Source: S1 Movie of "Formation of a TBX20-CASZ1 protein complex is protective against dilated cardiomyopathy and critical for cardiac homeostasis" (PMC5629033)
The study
The authors look for proteins that bind the heart transcription factor TBX20. They put an Avi tag on the end of one endogenous Tbx20 allele in mouse embryonic stem cells and add the biotin ligase BirA by lentivirus, so that tagged TBX20 can be biotinylated and pulled out. The cells are then put through a serum-free cardiomyocyte differentiation protocol.

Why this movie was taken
It is part of the basic check of the differentiated cells used for the pull-down. It shows the culture at day 7 of differentiation (the authors call the cells induced cardiomyocytes, iCMs); according to the protocol, cells were seeded as a layer on gelatin at day 4. Single panel, greyscale transmitted light, with no fluorescent marker visible. The text calls it time-lapse imaging. Frame interval, total duration and scale are not given, and no clock or scale bar is seen in the frames supplied.

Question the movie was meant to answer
How do the cells of this tagged line look and behave at day 7; is there any movement in the layer, and if so where, how large and with what timing?

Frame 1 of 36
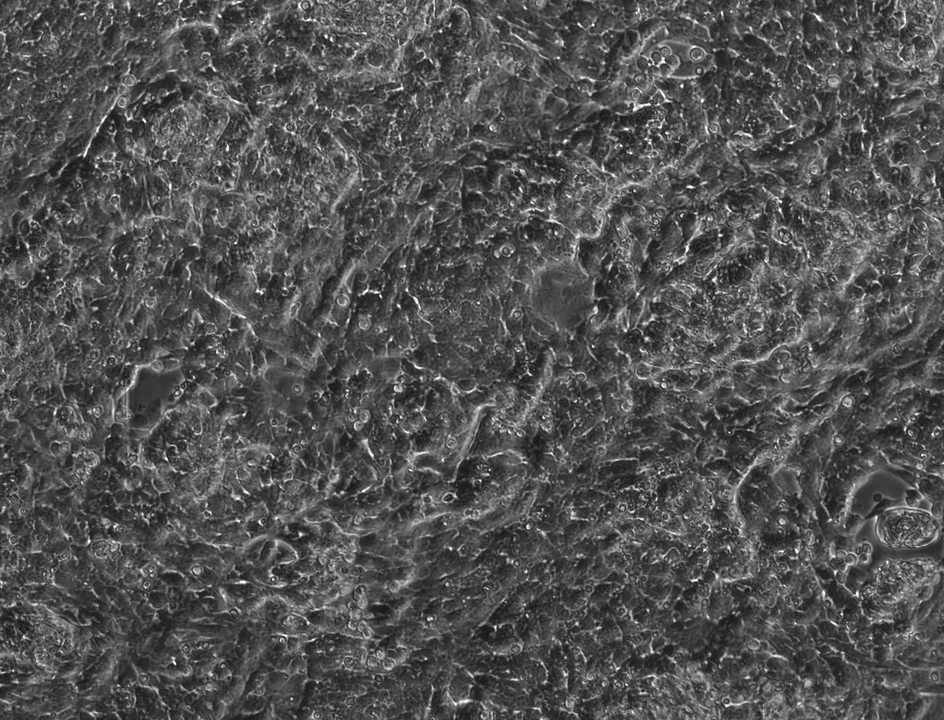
By day 7 these mouse embryonic stem cells, seeded on gelatin three days earlier, have formed a nearly confluent sheet. The cells press against one another with few boundaries easy to follow, and in places they lie in aligned, elongated bands or pile into thicker, granular mounds. Only a few gaps of bare or thinly covered substrate remain, one beside a rounded, compact cell cluster, and scattered small round bodies on top are probably dead or loosely attached cells.

In cardiomyocytes generally, spontaneous depolarisation opens calcium channels, calcium release from the sarcoplasmic reticulum lets myosin pull on actin in the sarcomeres, and gap junctions pass the excitation to neighbours, so a connected sheet can twitch as one. TBX20 helps run the gene programme behind this machinery, so a beating layer would suggest that tagging one allele and adding BirA still leaves cells able to become working cardiomyocytes, though it would not show that the tagged protein itself functions.

A single still cannot reveal contraction, and phase-type contrast without a marker cannot separate cardiomyocytes from other cell types. The continuous contacts make coordinated beating possible; rhythmic, reversible displacement of the cells in later frames would be the evidence for it.

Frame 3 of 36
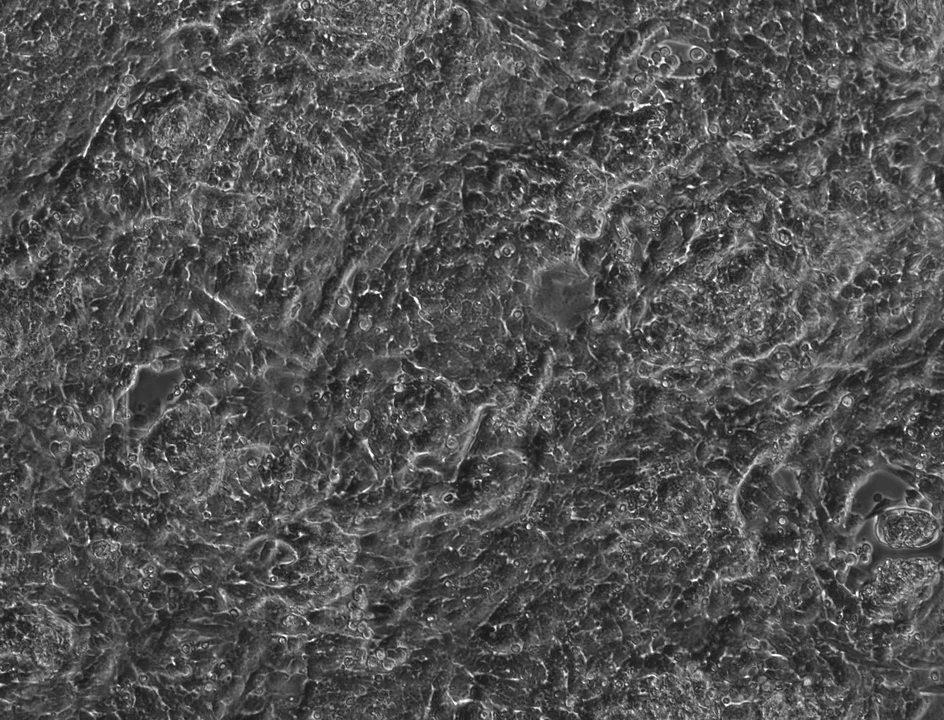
A contraction is probably passing through the sheet, ending in the patch beyond the central gap. At the start, cells above the bright strand are already drawn together; they spread back while cells just above the central gap pull inward and release. By this frame the patch beyond that gap, including a thick granular mound, shortens toward its own centre and drags the ridge below it along. Each shift is only about a tenth of a cell width or less.

Cell outlines converge within each group, as expected if calcium-triggered myosin shortens those cells, whereas passive drag alone would move them one way. The staggered order would fit excitation handed on through gap junctions, but separate pacemaker sites firing in turn could look the same. Two groups at the lower edge of the field also shorten, one after the other, away from this path.

The margin beyond the left-hand gap and the rounded cluster hold nearly still, so the culture as a whole has not shifted. The cells above the central gap have completed one contraction and release, but one cycle is not yet a rhythm.

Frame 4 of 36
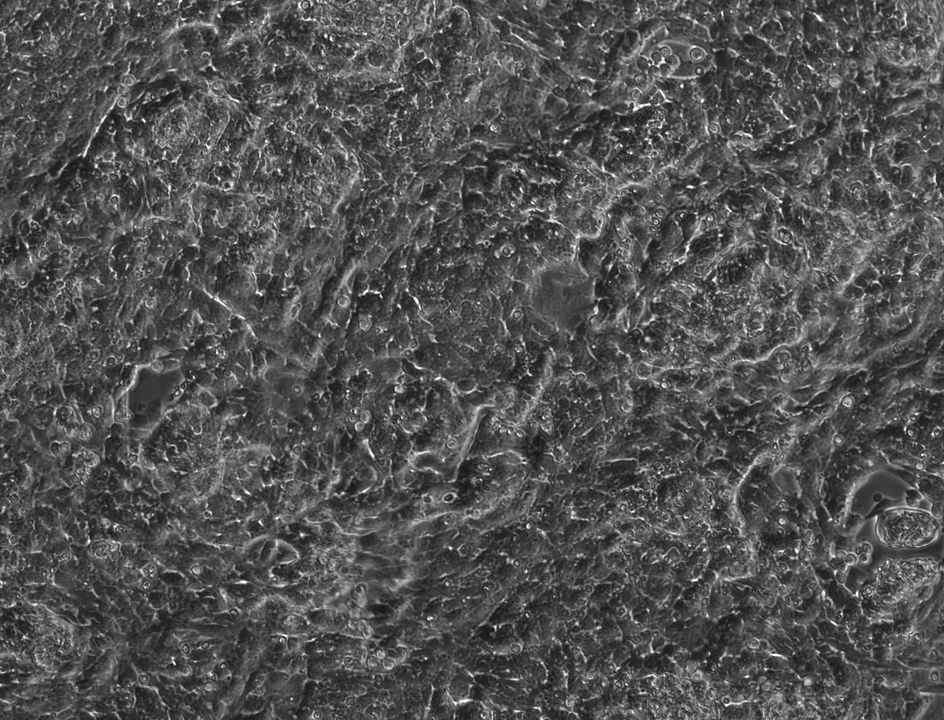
The contracting patch beyond the central gap is probably letting go. The granular mound returns almost to rest in this single step and the ridge it had dragged slides back, while the cells on its far side have recovered only about halfway. Relaxing cardiomyocytes would produce this as calcium is pumped back into the sarcoplasmic reticulum, myosin releases actin, and stretched neighbours and attachments pull the cells back.

Contraction has not ended but moved on. Cells at the edge of the field beyond the patch now shorten strongly, which may be what keeps the far side stretched. A second group, in the lower sheet between the left-hand gap and the centre, also softens into hazy bands as its cells converge. Both shorten after the patch, so the areas are out of phase, which could mean delayed conduction or separate pacemaker sites. The left-hand gap hardly moves, and the small group in the lower corner of the field that was contracted last time has released.

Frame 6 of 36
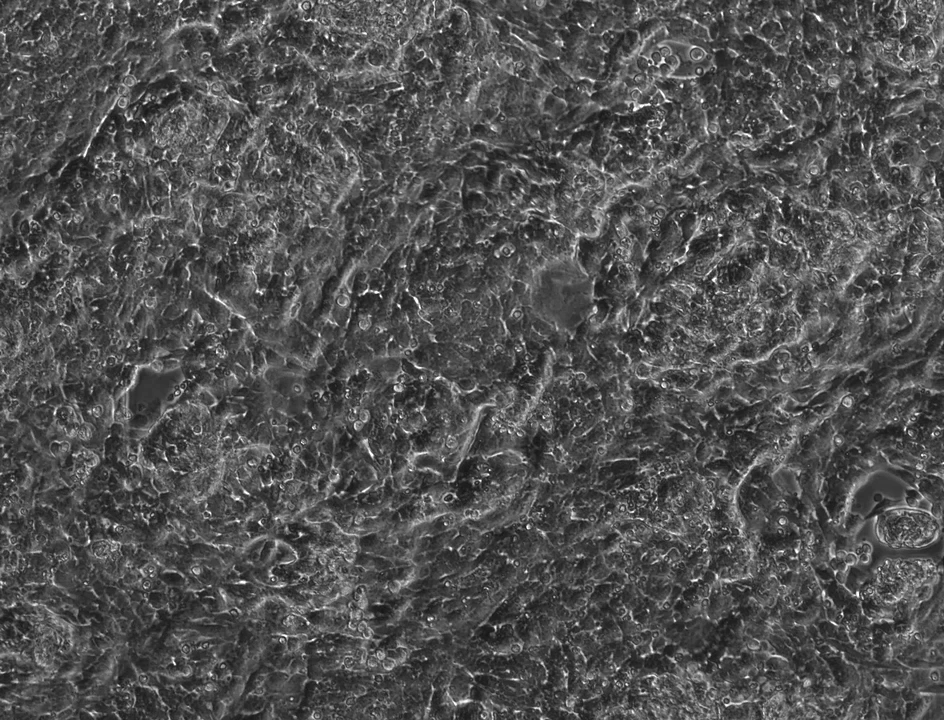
The contraction probably completes a full circuit of the sheet in this interval. The lower group stays shortened midway through the interval and relaxes by this frame. The granular cells just below the left-hand gap contract and release within the same two frames, so the softening there is a real beat rather than a focus change. Cells above the bright strand shorten next, and those above the central gap have joined by this frame. The group above the strand was contracted when the movie began, so activity has returned to where it started after four to five frames.

Each group passes the turn to its neighbour and then rests, in the order strand, central gap, far patch, lower sheet, left-hand gap and strand again. Excitation travelling round a closed path through gap junctions would do this, each group having recovered by the time the wave returns. Pacemaker sites firing in a fixed order could imitate it, and one turn is not enough to tell.

A group at the lower edge of the field also beats again, three frames after its last beat, apparently to its own timing.

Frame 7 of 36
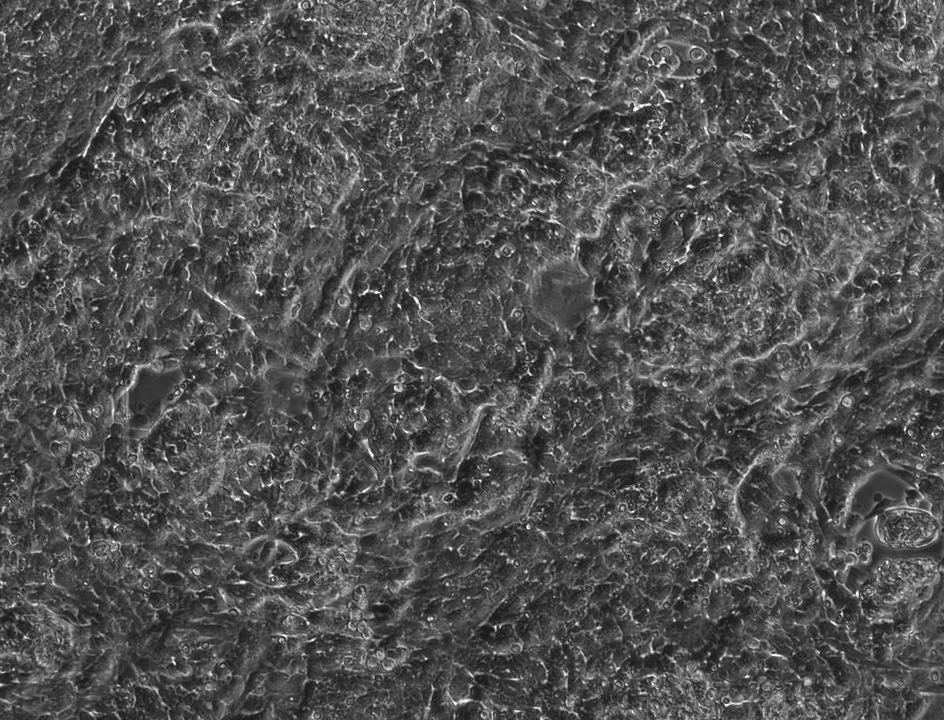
The patch beyond the central gap is probably contracting again, about four frames after its first beat. Its far side blurs into hazy, stretched texture and the cells converge on the middle of the patch; the granular mound and the ridge below it are pulled along by nearly as much as before. The cells above the strand have just let go and those above the central gap are partly released, so the patch is again reached from that side, as in the first turn.

Seeing the distortion appear, reverse and return in one place favours beating over crawling or slow settling. In cardiomyocytes, a renewed depolarisation would release calcium again once the stores have refilled, so a wave coming round would find these cells excitable. A second passage in the same direction makes chance order less likely, although pacemaker sites with a fixed offset remain possible.

The lower sheet is at rest, as its later place in the order predicts. The group in the lower corner of the field, below the left-hand gap, shortens for the second time.

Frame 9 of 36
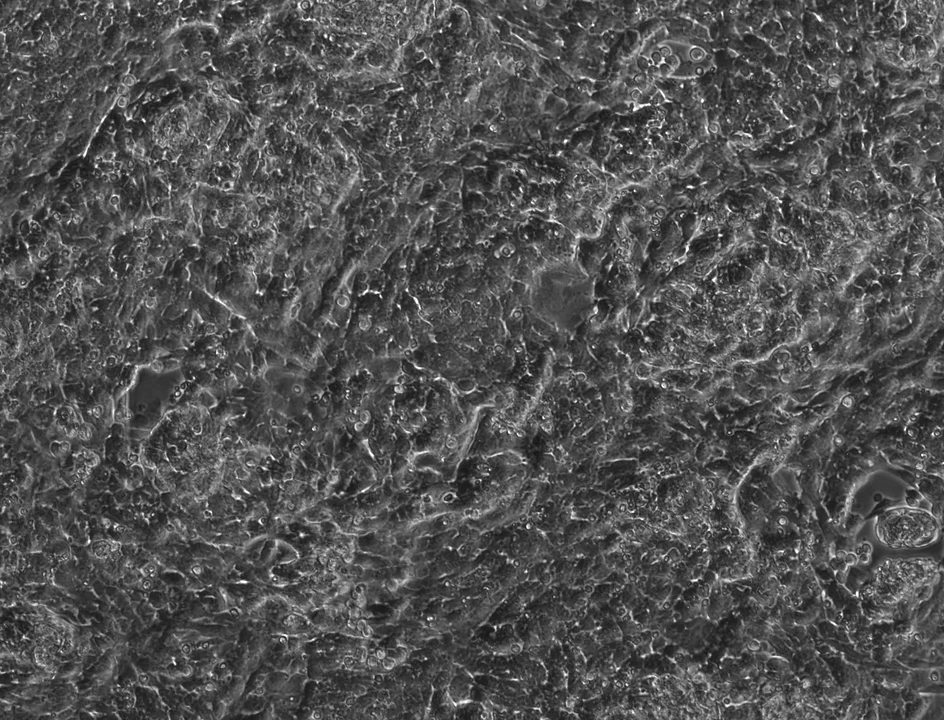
The patch beyond the central gap is probably relaxing from its second beat while contraction travels on round the lower part of the sheet. Its haze clears by about half first and is gone by this frame, as expected if calcium is pumped back into the sarcoplasmic reticulum and myosin lets go progressively. Midway, cells at the field edge beyond it and cells in the lower sheet near the centre shorten.

By this frame the contraction lies in the rest of the lower sheet and in the granular cells just below the left-hand gap, where cell outlines converge strongly. The change in these granular cells is therefore a shortening, not a recovery. They beat about two frames after the patch, nearly half a cycle away, as they did in the first turn.

Repeated delays in the same order are best explained by excitation conducted from group to group, though no calcium or voltage signal reports it. A group at the lower edge of the field contracts at the same moment as the left-hand granular cells, but it had led them in the first turn, so its timing seems independent.

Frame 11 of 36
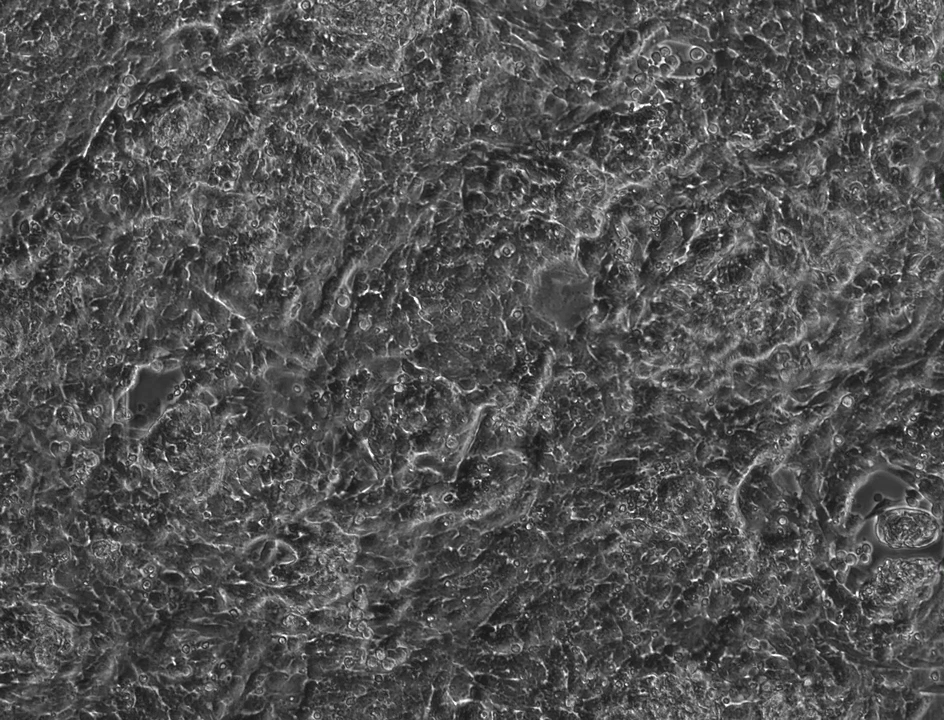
The patch beyond the central gap is probably starting its third contraction, after the wave of shortening has again come round the opposite side of the sheet. The granular cells below the left-hand gap and the lower sheet let go in the first step, just as the cells above the strand shorten. Those above the central gap follow, and by this frame the far side of the patch blurs while the mound and the ridge below it have begun to move.

Soft curved bands appear below the left-hand gap as the granular cells relax, so here the bands mark rest. These cells and the patch are in opposite phases and do not overlap.

Beats in the patch lie about four frames apart twice running. A steady circulating wave would keep all groups at one period with fixed delays, which is what the sheet now shows; unrelated pacemaker sites would tend to drift apart. The groups at the lower edge and lower corner have shorter intervals, between three and four frames, and do not keep this order, so they probably have another driver.

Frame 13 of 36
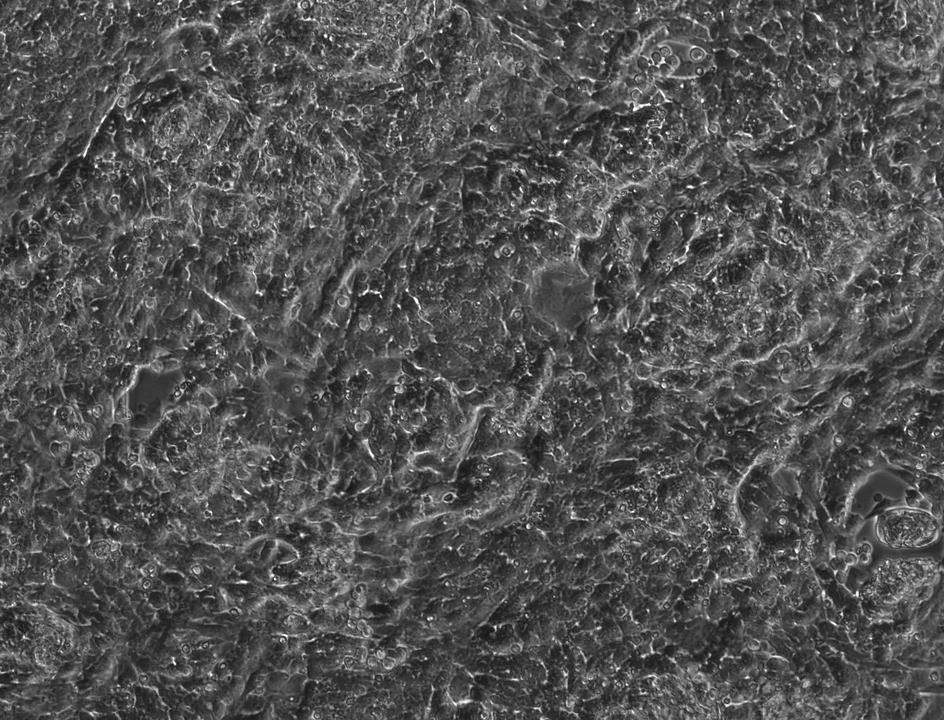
The patch beyond the central gap is probably completing its third beat and relaxing. The granular mound is still shortening midway, when the far side has already begun to let go, and both are close to rest by this frame, with a little haze left on the far side. Late pull from the field-edge cells beyond, which contract midway, could hold the far side stretched; slower calcium removal there is another possibility.

As the patch lets go, the lower sheet and the granular cells just below the left-hand gap contract, clearly so by this frame. Their outlines draw together and the curved bands lose definition. The two regions therefore alternate instead of beating together, with the same delay as in the earlier turns.

Cells return close to their earlier positions, as expected when adhesions and stretched neighbours act as springs once myosin releases actin. Three cycles in the same order make spontaneous beating very likely, and sequential conduction the most economical link, though the true rate remains unknown.

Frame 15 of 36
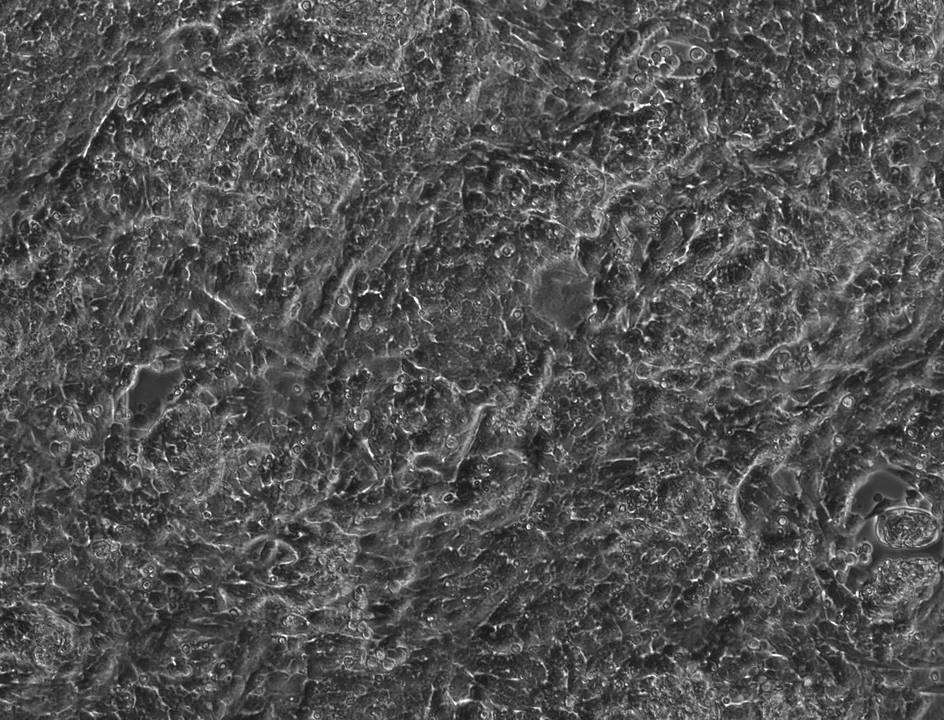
The cells above the central gap are probably contracting strongly, as the wave of shortening moves toward the patch beyond them. Midway, the cells above the bright strand are contracted; by this frame they have let go and those above the gap converge sharply on a point beside it. The far side of the patch has only begun to soften, so its fourth beat is starting but not established.

The granular cells just below the left-hand gap and the lower sheet relax over the same interval, and the curved bands along the granular cells' edge become clear again. Most of the lower sheet is then at rest, as expected in cells waiting for their calcium stores and membrane to recover.

Activity thus occupies one side of the sheet while the opposite side rests, and the active side shifts each frame. That is what a wave circulating around a central region would look like, and it is hard to explain by passive pulling. The bright strand is tugged slightly as its neighbours contract.

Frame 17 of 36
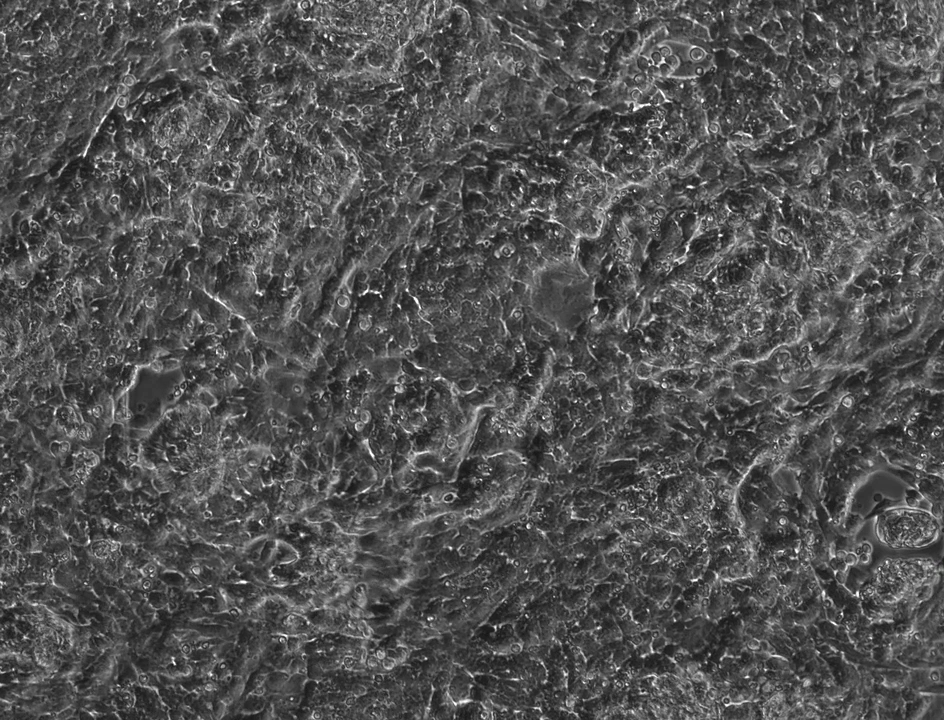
The patch beyond the central gap probably makes its fourth beat, so the softening I hesitated over last time was its start. Midway, the granular mound, the ridge below it and the far side are all strongly drawn in, one of the largest shifts so far. By this frame the mound has recovered and the far side has partly cleared. The peak falls between four and five frames after the third, which a steady rhythm sampled at whole frames would give.

Contraction has passed on: cells at the field edge beyond the patch are now strongly shortened, and the lower sheet softens into hazy bands as it contracts in its turn. The granular cells below the left-hand gap have only begun to move. They follow the patch in each turn seen so far, so they do not lead it.

The groups at the lower edge and lower corner beat at the two successive frames of this interval, as they have several times before. The steady one-frame delay between them suggests that these two are linked with each other, perhaps beyond the edge of the field.

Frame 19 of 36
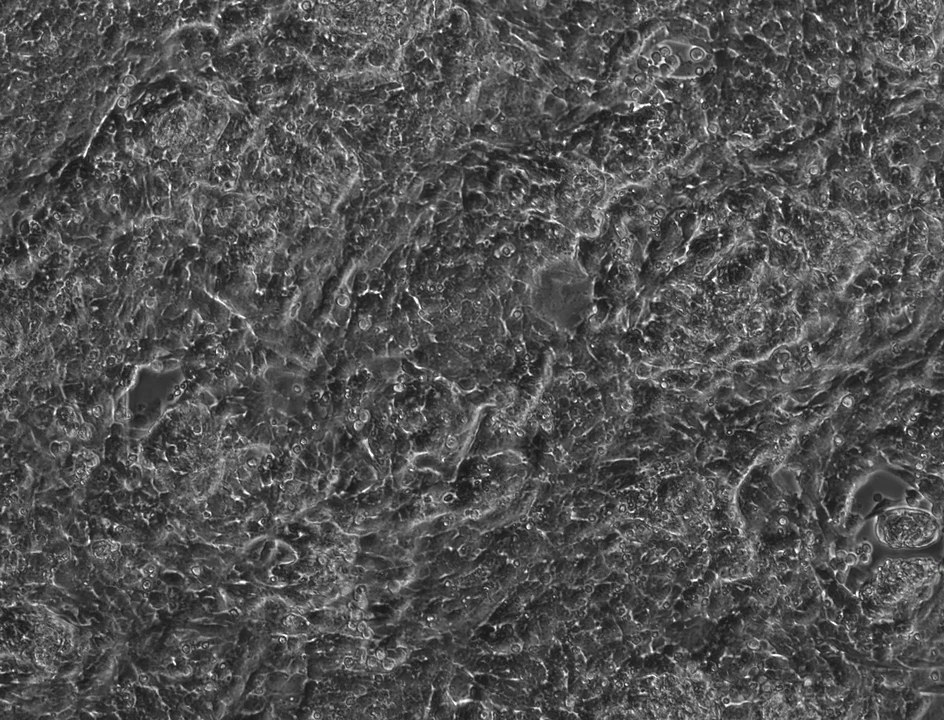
The contraction probably moves from the lower sheet, through the cells beside the left-hand gap, back to the cells above the strand and central gap. The lower sheet stays shortened midway, together with the granular cells just below the left-hand gap, whose curved bands blur. By this frame both have relaxed and the bands are clear again. The cells above the strand are contracted in both frames, and those above the central gap now shorten strongly.

This closes another turn and lies directly ahead of the patch beyond the gap, which has finished its release and rests. The sequence is continuous: neighbours overlap in time, while regions on opposite sides of the centre do not. A wave conducted through coupled cells would give such overlap, whereas independent pacemaker sites would have no reason to line up with distance around the sheet.

The margin beyond the left-hand gap stays still, so the pull fades out in attached or non-contracting cells there.

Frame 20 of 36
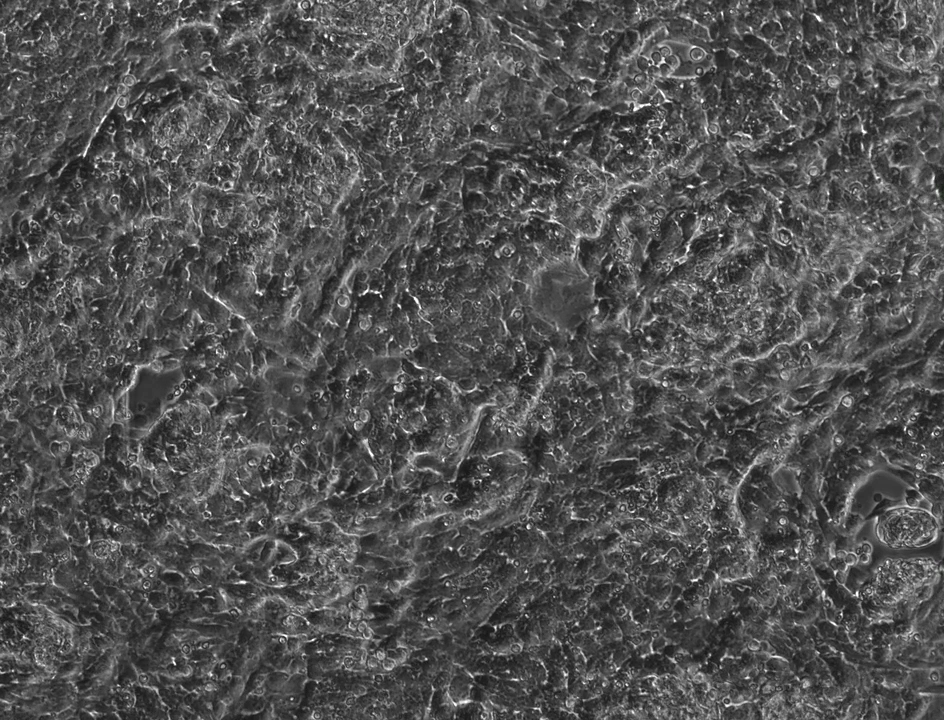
The patch beyond the central gap is probably making its fifth contraction. Over this single-frame step the granular mound, the ridge below it and the far side all draw toward the middle of the patch, as strongly as in any beat so far, so this is a new beat and not late relaxation of the fourth. Cells near the field edge are tugged as well, as passive neighbours of a shortening region would be.

At the same time the cells above the strand let go completely and those above the central gap almost do. The step therefore catches contraction being handed from the cells above the gap to the patch beyond it, as excitation conducted through gap junctions would do.

The beat comes about four frames after the fourth, in keeping with the rhythm. The lower sheet and the granular cells below the left-hand gap rest, as their later place in the order predicts. The group at the lower edge of the field contracts too, but its phase relative to the patch has shifted from turn to turn.

